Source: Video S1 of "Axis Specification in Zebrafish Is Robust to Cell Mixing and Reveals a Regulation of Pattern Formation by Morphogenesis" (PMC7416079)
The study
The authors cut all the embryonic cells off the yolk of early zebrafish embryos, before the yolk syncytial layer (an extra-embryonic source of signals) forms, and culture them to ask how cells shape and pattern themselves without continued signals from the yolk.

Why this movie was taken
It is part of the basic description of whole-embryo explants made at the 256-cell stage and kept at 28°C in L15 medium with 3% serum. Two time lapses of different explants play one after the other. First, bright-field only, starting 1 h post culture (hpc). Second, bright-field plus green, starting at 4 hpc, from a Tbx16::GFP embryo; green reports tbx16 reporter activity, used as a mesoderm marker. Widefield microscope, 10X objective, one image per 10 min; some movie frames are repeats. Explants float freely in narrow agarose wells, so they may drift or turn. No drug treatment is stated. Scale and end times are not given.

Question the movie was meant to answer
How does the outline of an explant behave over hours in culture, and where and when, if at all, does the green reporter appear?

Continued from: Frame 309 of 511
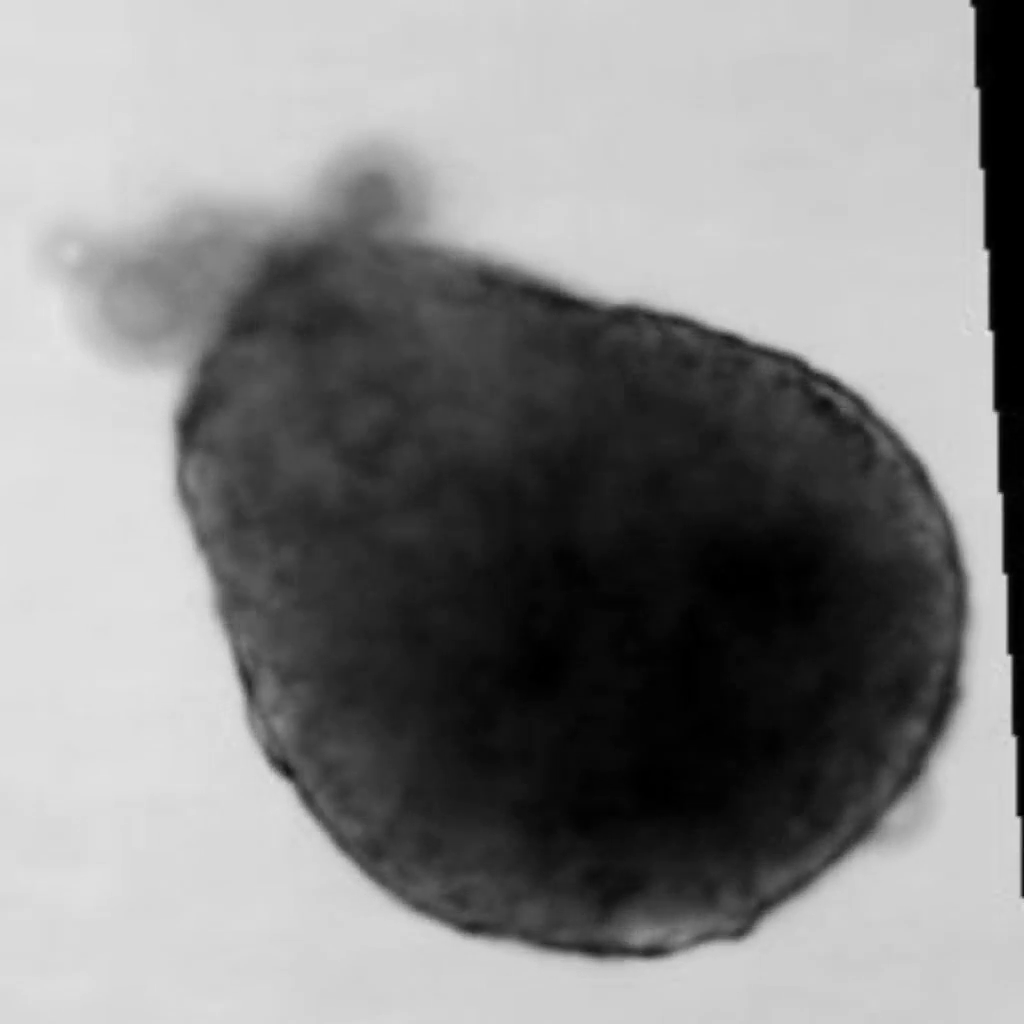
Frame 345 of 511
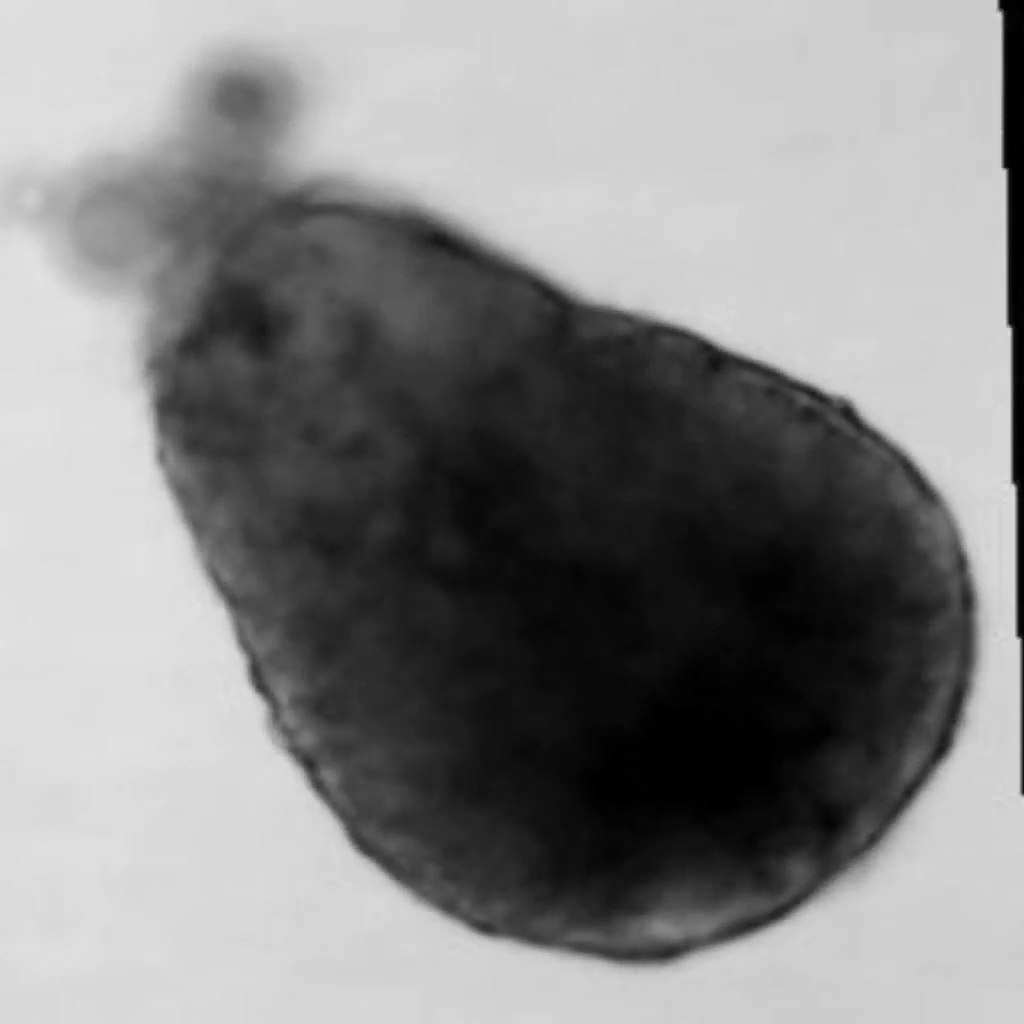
The explant's extension is becoming a distinct region rather than just the tapered end of a pear. The narrow end keeps advancing gradually, and a shallow notch now sets it off from the rounder body on one flank, while the opposite flank stays nearly straight. The rounder end barely moves, so tissue is being added to or lengthened within the narrow region, probably by deep cells moving in and intercalating. A one-sided notch could mean that the two flanks behave differently, or that the extension bends slightly out of the image plane.

The extension becomes paler and mottled as the darkest tissue lies farther back, consistent with a thinner or looser tip. A compact dark patch also develops inside the tip, perhaps a surface fold, dying cells or local condensation; bright-field cannot identify it as mesoderm. The pale bulges stay attached and ride outward with the tip. Small clear vesicles appear beside both the flank and the rounder end, then vanish, so minor blebbing or shedding continues without halting elongation.

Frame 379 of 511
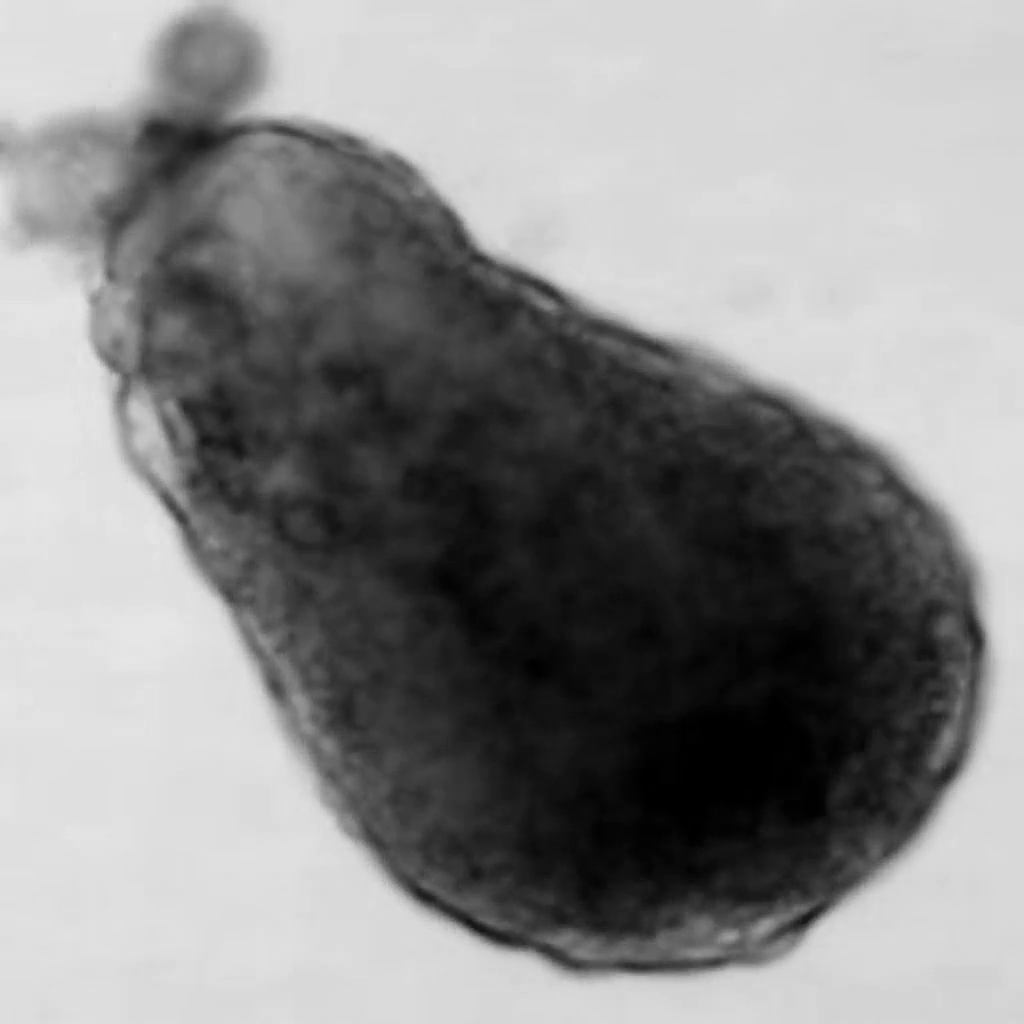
The explant's extension is becoming a blunt lobe with a neck: it keeps advancing while the one-sided notch deepens and broadens into a clear concavity, and the rounder end stays almost in place. Sustained narrowing behind an advancing tip fits deep cells intercalating in the neck, though single-cell movements are still unresolved. The tip becomes a paler dome, suggesting thinner or looser tissue there.

The outer boundary now lifts from the cells beneath, most clearly on the flank opposite the notch, where a narrow clear gap widens late in the interval, with a small blister nearer the tip. Fluid is probably collecting under the covering epithelium, or the deep cells are pulling inward faster than it can follow. A sharper focus early on reveals some of this double rim, but the later widening looks real.

The dark patch breaks up into mottled clusters and rounded outlines, making a single compact condensation less likely. Rounded or dying cells are possible. The outer bulges persist at the tip.

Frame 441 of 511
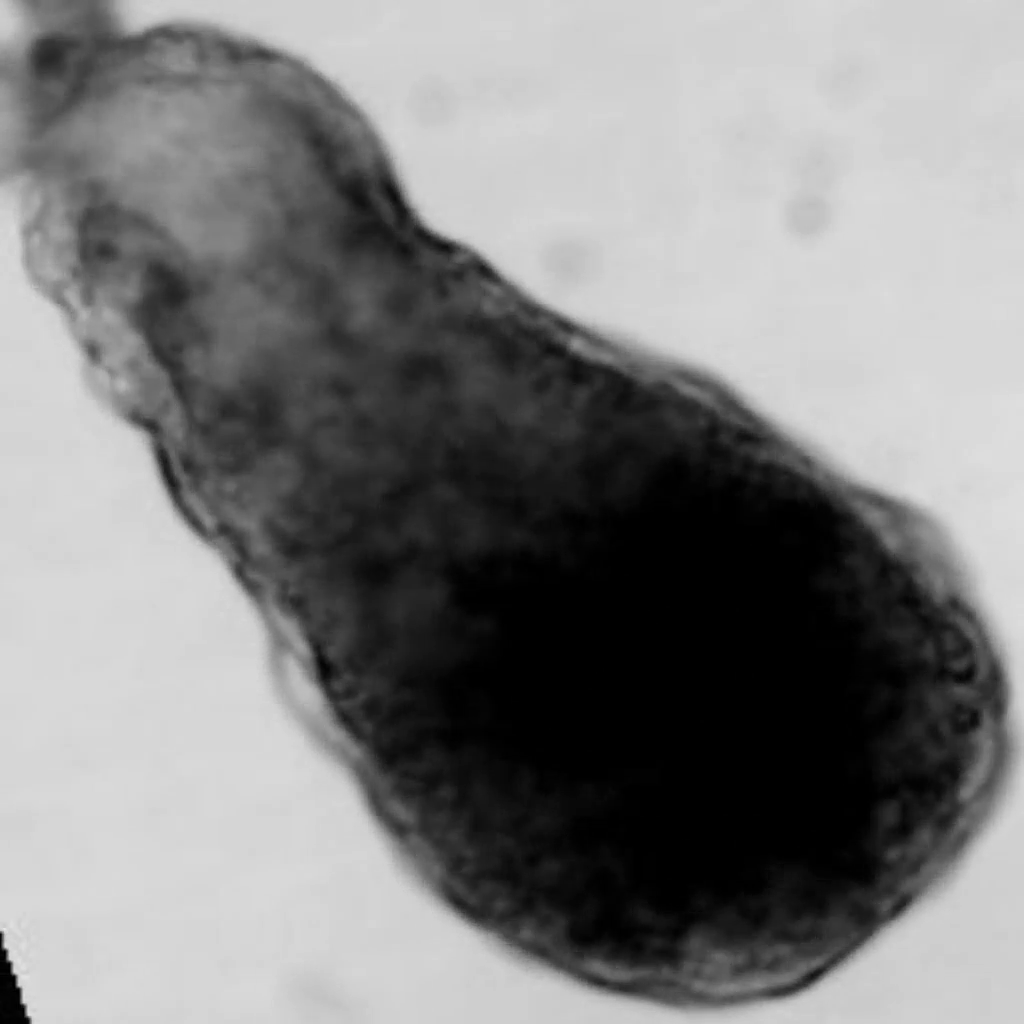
The explant is still elongating, and the narrowing now reaches beyond the neck: the tip advances steadily, the concavity deepens, and the flanks of the rounder body draw in. Length gained as width is lost fits convergence and extension by deep-cell intercalation better than simple swelling, although cell movements remain unresolved. The rounder end also shifts slightly outward, by drift or by lengthening at both ends.

The two regions differ more strongly. The extension becomes paler, with a translucent dome at its tip, while the body's core grows larger and more opaque under a similarly bright background. The body is probably thickening out of the image plane or packing more densely, while the extension thins or hydrates.

The covering layer separates from the deep cells in more places, including both flanks of the body, and pale, ragged material widens beside the tip. Rounded outlines appear beneath the rim of the rounder end midway and persist, perhaps loosened or dying cells. Mesoderm identity remains unreadable without the reporter.

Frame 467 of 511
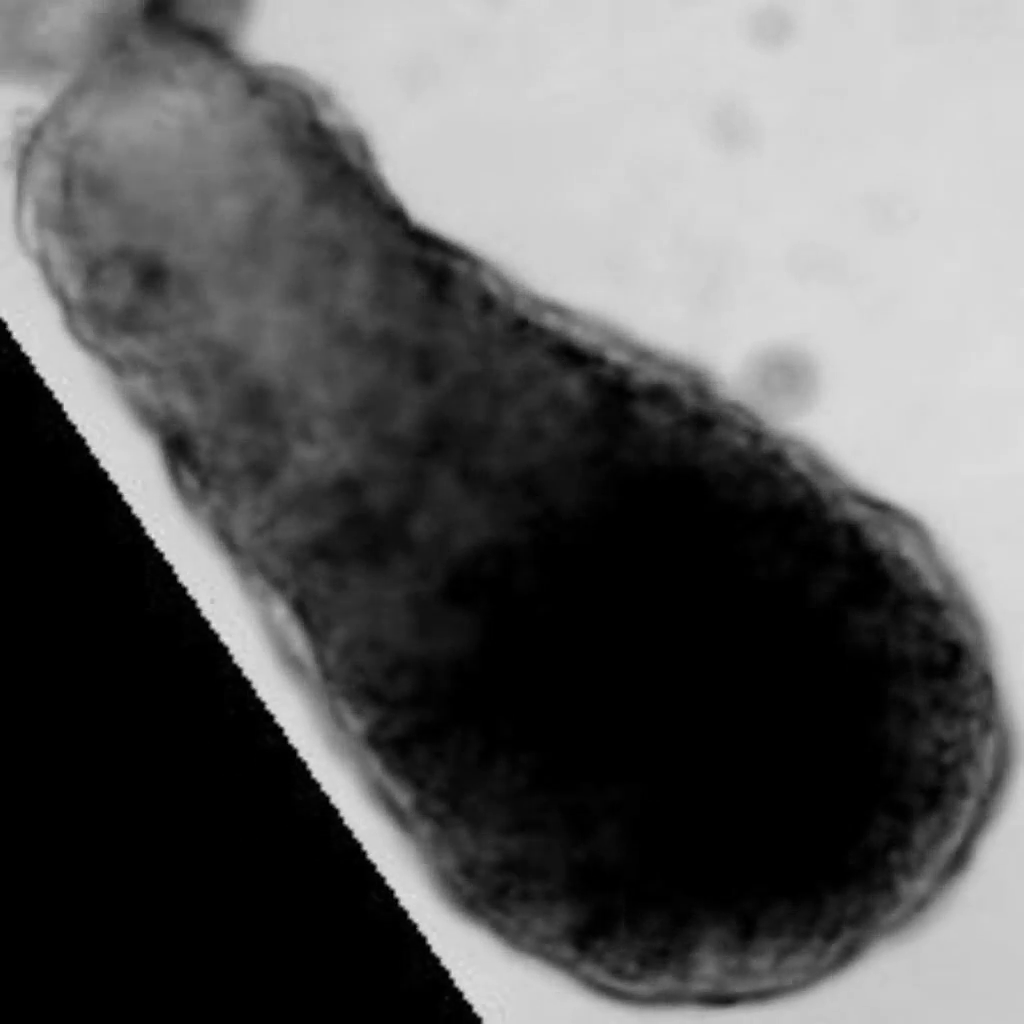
The explant keeps its long, pear-like form with little further gain in length, so extension has slowed or is nearing a plateau. The extension does not narrow measurably either, which fits a pause in convergence. Its bulging shoulder flattens and looks more finger-like, while the rounder body and its opaque core change little. This happens late, during and after an abrupt turn of the explant in its well by roughly 24 degrees, so a changed viewing angle probably explains much of it.

The surface appearance changes most. On the body flank opposite the notch, the clear blister rounds up midway, then loses its outline as the explant turns and is left as a narrow gap. Rolling out of profile is the likeliest reason, although fluid under the covering layer may also have drained or spread. Near the tip, the ragged pale bulges give way to a smoother, thin double rim over the same stretch, through rotation out of profile, shedding or resorption. The rounded outlines at the rounder end also fade, so they need not mark lasting cell loss. The clump at the tip remains in contact but shifts around it, again as expected if the explant rolls.

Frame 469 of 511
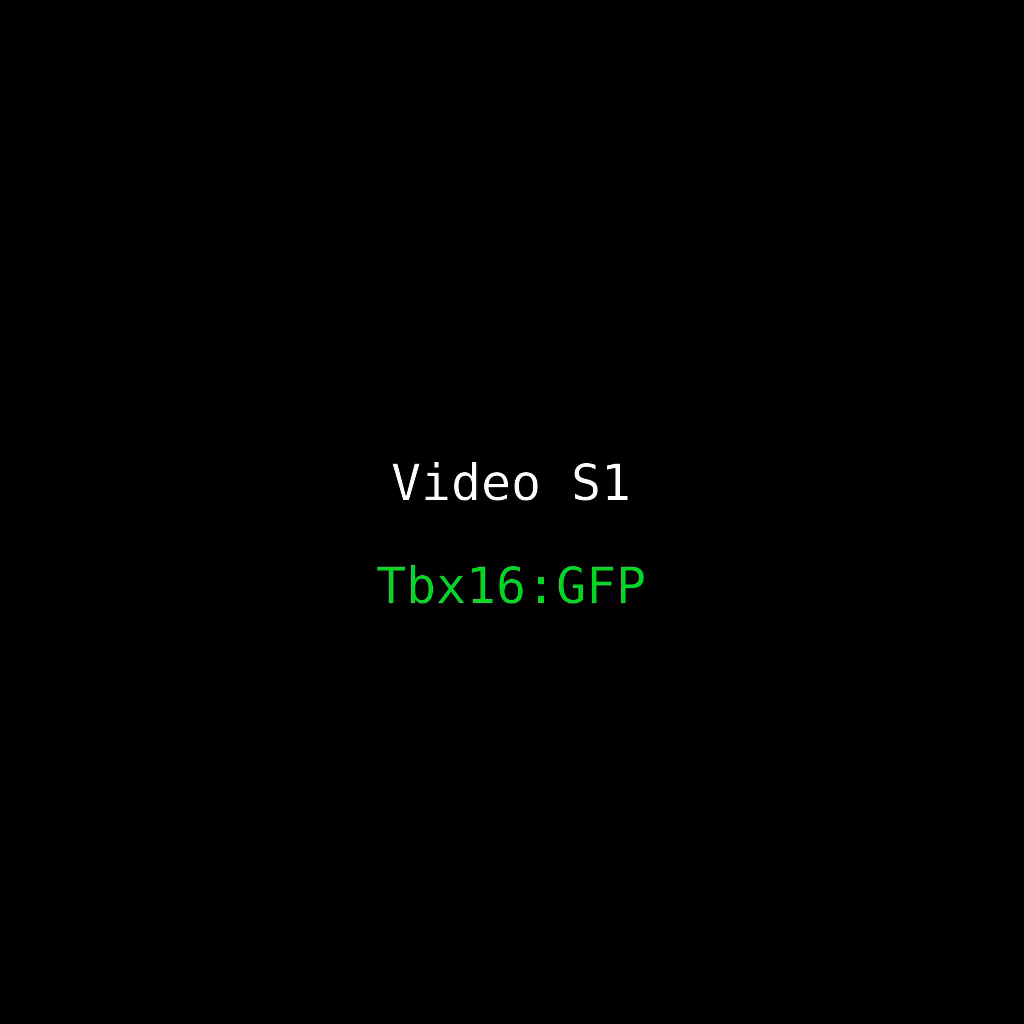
The first explant ends its recording still elongated, with no measurable change in its extension, body or covering layer over the last step. Its shape is therefore stable on this short timescale, which fits the slowing of extension noted before but cannot show that elongation is finished. A small round body beside the body flank sits slightly farther off, probably just drifting.

The title card now introduces a different explant, from a Tbx16::GFP embryo, so the blank field says nothing about tissue or reporter. In intact embryos, Nodal and FGF signalling help switch on tbx16 in the mesendodermal margin, and Tbx16 supports mesodermal cell movement. Localized GFP here would suggest mesoderm patterning without continued yolk signals. GFP must mature and then persists, so its appearance lags promoter activation and its presence need not mean ongoing transcription. It also cannot directly identify the first explant's extension as mesoderm.

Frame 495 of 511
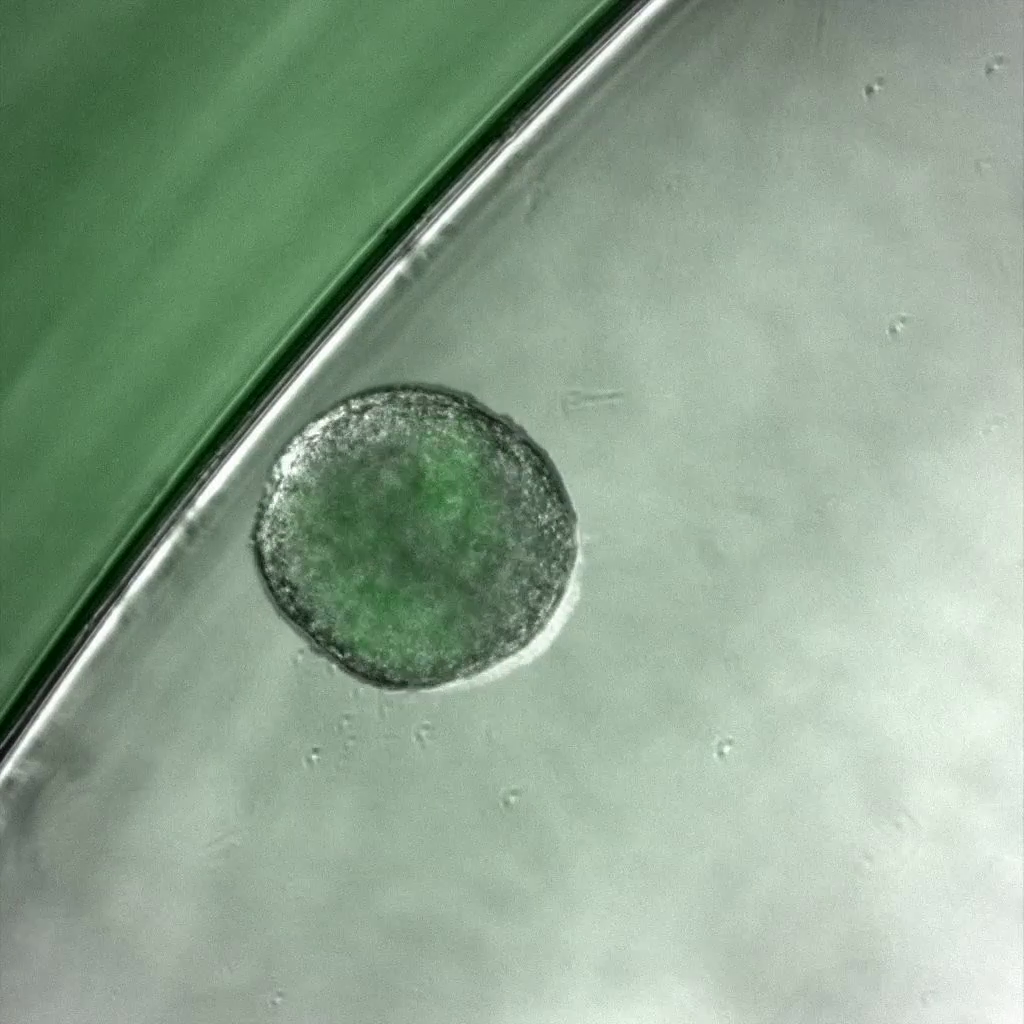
The second explant is still nearly spherical, yet it probably already contains cells with tbx16 reporter activity. Weak GFP is uneven inside the mass, with one stronger patch toward one side, a broader, dimmer one toward the opposite side and little at the rim. If real, this patchiness suggests that mesodermal patterning began before overt elongation and without continued yolk signals. Inherited dorsal determinants and Nodal signalling among the blastoderm cells could support it, but neither is visible here.

The evidence is tentative: the agarose wall also gives signal in this channel, and a thick explant centre could add autofluorescence or out-of-focus light. Thickness alone would not easily explain separate patches, which may instead be parts of one domain seen face-on. Since this recording starts at 4 hpc, when the reporter switched on cannot be read from this view.

A pale crescent along one slightly flattened side may be a fluid-lifted covering layer or extruded material, as in the first explant, but it shows no clear GFP enrichment and is not yet an extension.

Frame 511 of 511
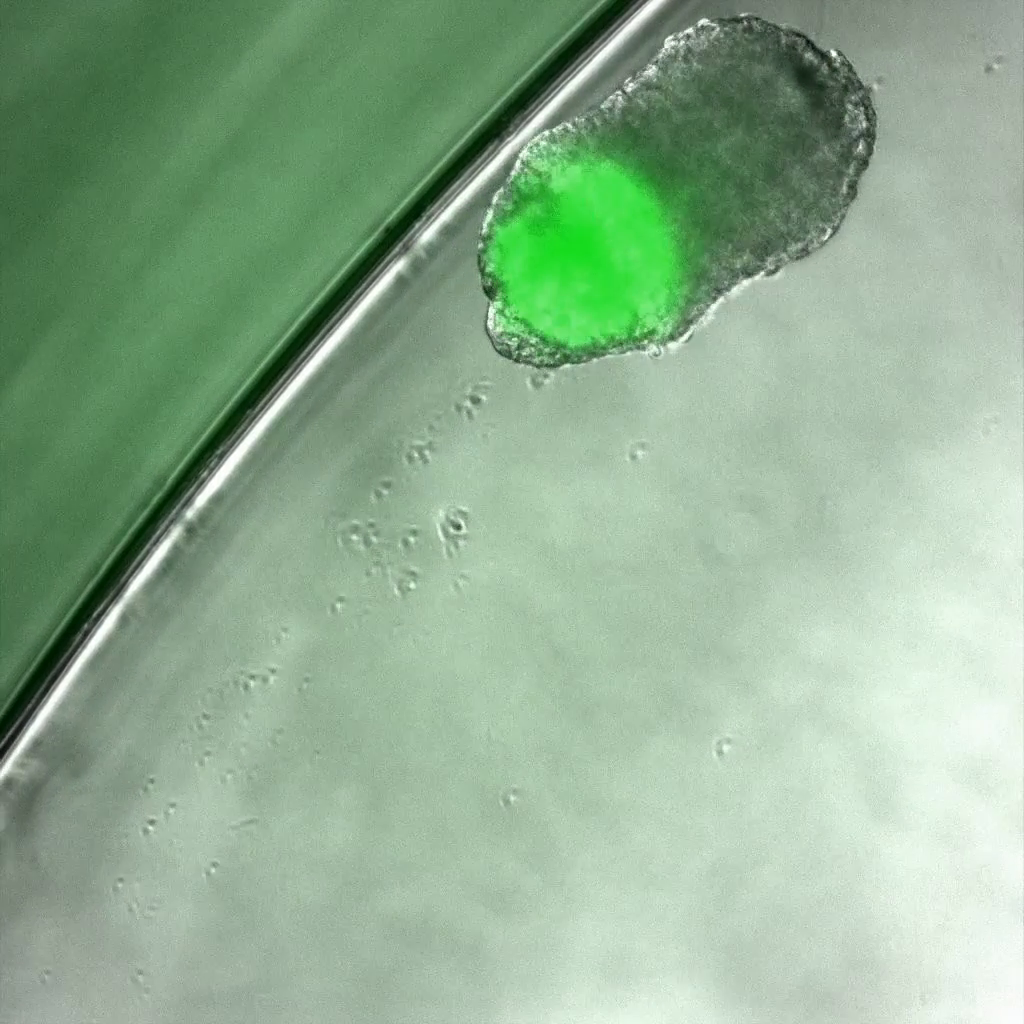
The explant has polarised: tbx16 reporter activity gathers at one end, and the mass then elongates along that same axis. Once the explant has shifted, and probably turned, beside the agarose wall, GFP forms a single domain at one pole while the outline is still nearly round. Total GFP rises only modestly across that shift, so the earlier patches were probably one domain seen face-on. GFP then brightens severalfold, up to display saturation, while the wall's signal hardly changes, so this is real reporter accumulation. Polarity becoming visible before elongation fits mesoderm patterning without continued yolk signals.

The domain enlarges rather than tightens: its area roughly doubles after it becomes polar, through accumulation in dim cells, new expression or lengthening of the domain itself. Saturation exaggerates both this growth and the sharper-looking border, so neither sorting nor compaction can be inferred. A shallow waist forms near the border as the explant lengthens. Convergence and intercalation probably drive this, but single cells are not resolved, and contact with the wall, which runs along the long axis, may guide its direction. The rim stays GFP-poor, consistent with a non-mesodermal covering layer. A clear pocket with rounded bodies appears transiently at the opposite end. Similar explants form a luminal cavity there, opposite their extension (PMC7190352), though local fluid or cell loss would also fit. Which end is actively extending cannot be settled in this drifting explant.

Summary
Zebrafish blastoderm cells cut from their yolk close into a cohesive ball, then break symmetry and elongate without continued yolk signals. The first recording starts at 1 hpc. Its frame interval cannot be fixed from the movie, so I give frames. The explant stays nearly round through about frame 173. On one side its covering layer lifts, balloons and collapses (63-82), with a 4% drop in projected area, and that side goes on shedding. The explant is slightly oval by frame 199, pear-shaped by 263 and clearly tapered by 309. A neck follows (345-379), and narrowing spreads into the body (441) before lengthening slows (441-467). From 173 to 441 the long axis grows by about two thirds and the short axis shrinks by about a fifth, while volume estimated from the outline stays nearly constant. That fits deep-cell convergence and intercalation better than swelling, though single cells are not resolved.

In the second explant, recorded from 4 hpc, weak tbx16 reporter patches at frame 495 give way to one bright domain at a single pole by 497, while the outline is still nearly round. The explant is elongated along that axis by 511. In similar explants, organization requires polarized inheritance of dorsal-marginal maternal factors (PMC7190352), and Nodal induces convergence and extension (PMC7250581). Both probably act here, but the movie shows neither.

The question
The movie answers this partly. For the outline, the answer is clear in one explant: round (27), slightly oval (199), tapered (309), then long and pear-like with a neck (467). Drift and turning may exaggerate single steps but do not easily explain the sustained trend. The extension does not simply follow the early ovalness: the long axis swings by about 20 degrees toward the weak side between 201 and 263.

For the reporter, place is clear and onset is not. GFP concentrates at one pole before overt elongation (497) and stays there as the explant lengthens (511). If each of these frames is one 10-min step, polarity is visible by about 4.5 hpc and the recording ends near 7 hpc. Weak GFP is probably present from the start, and GFP maturation delays the readout, so promoter activation could be earlier; in similar explants tbx16 transcripts are already detected at sphere stage (PMC7190352). Without a reporter in the first explant, its extension cannot be called mesoderm. One explant per condition gives no measure of reproducibility.

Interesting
1. The first explant extends on the side where its covering failed and cells were shed (82, 199, 309). The old cut edge, once nearest the yolk, might carry marginal identity, or a weak covering there might let tissue bulge. The explant rolled in between (143-146), so confidence in the association is moderate, in a cause low. Test: photolabel the cut margin, or wound elsewhere, and track where the extension forms.

2. The covering layer lifts from the deep cells, first before the early collapse (63-80) and again during elongation (379-457). Its later flattening coincides with a sharp turn of the explant (457-460), so it may only have rolled out of profile. Deep cells may pull away, or an epithelial barrier may trap fluid. Confidence is moderate that the gap is real, low on its cause. Test: image membrane-labelled covering cells in 3D with a fluorescent dextran, and perturb junctions.

3. The tbx16 domain grows as it brightens, its area roughly doubling between 499 and 511, rather than condensing. More cells may switch on the reporter, dim cells may accumulate GFP, or the domain may lengthen with the explant. Display saturation inflates the area and sharpens the edge, so confidence is moderate for growth and low for its cause. Test: track nuclei by light sheet with unsaturated GFP, and block Nodal signalling or convergence.

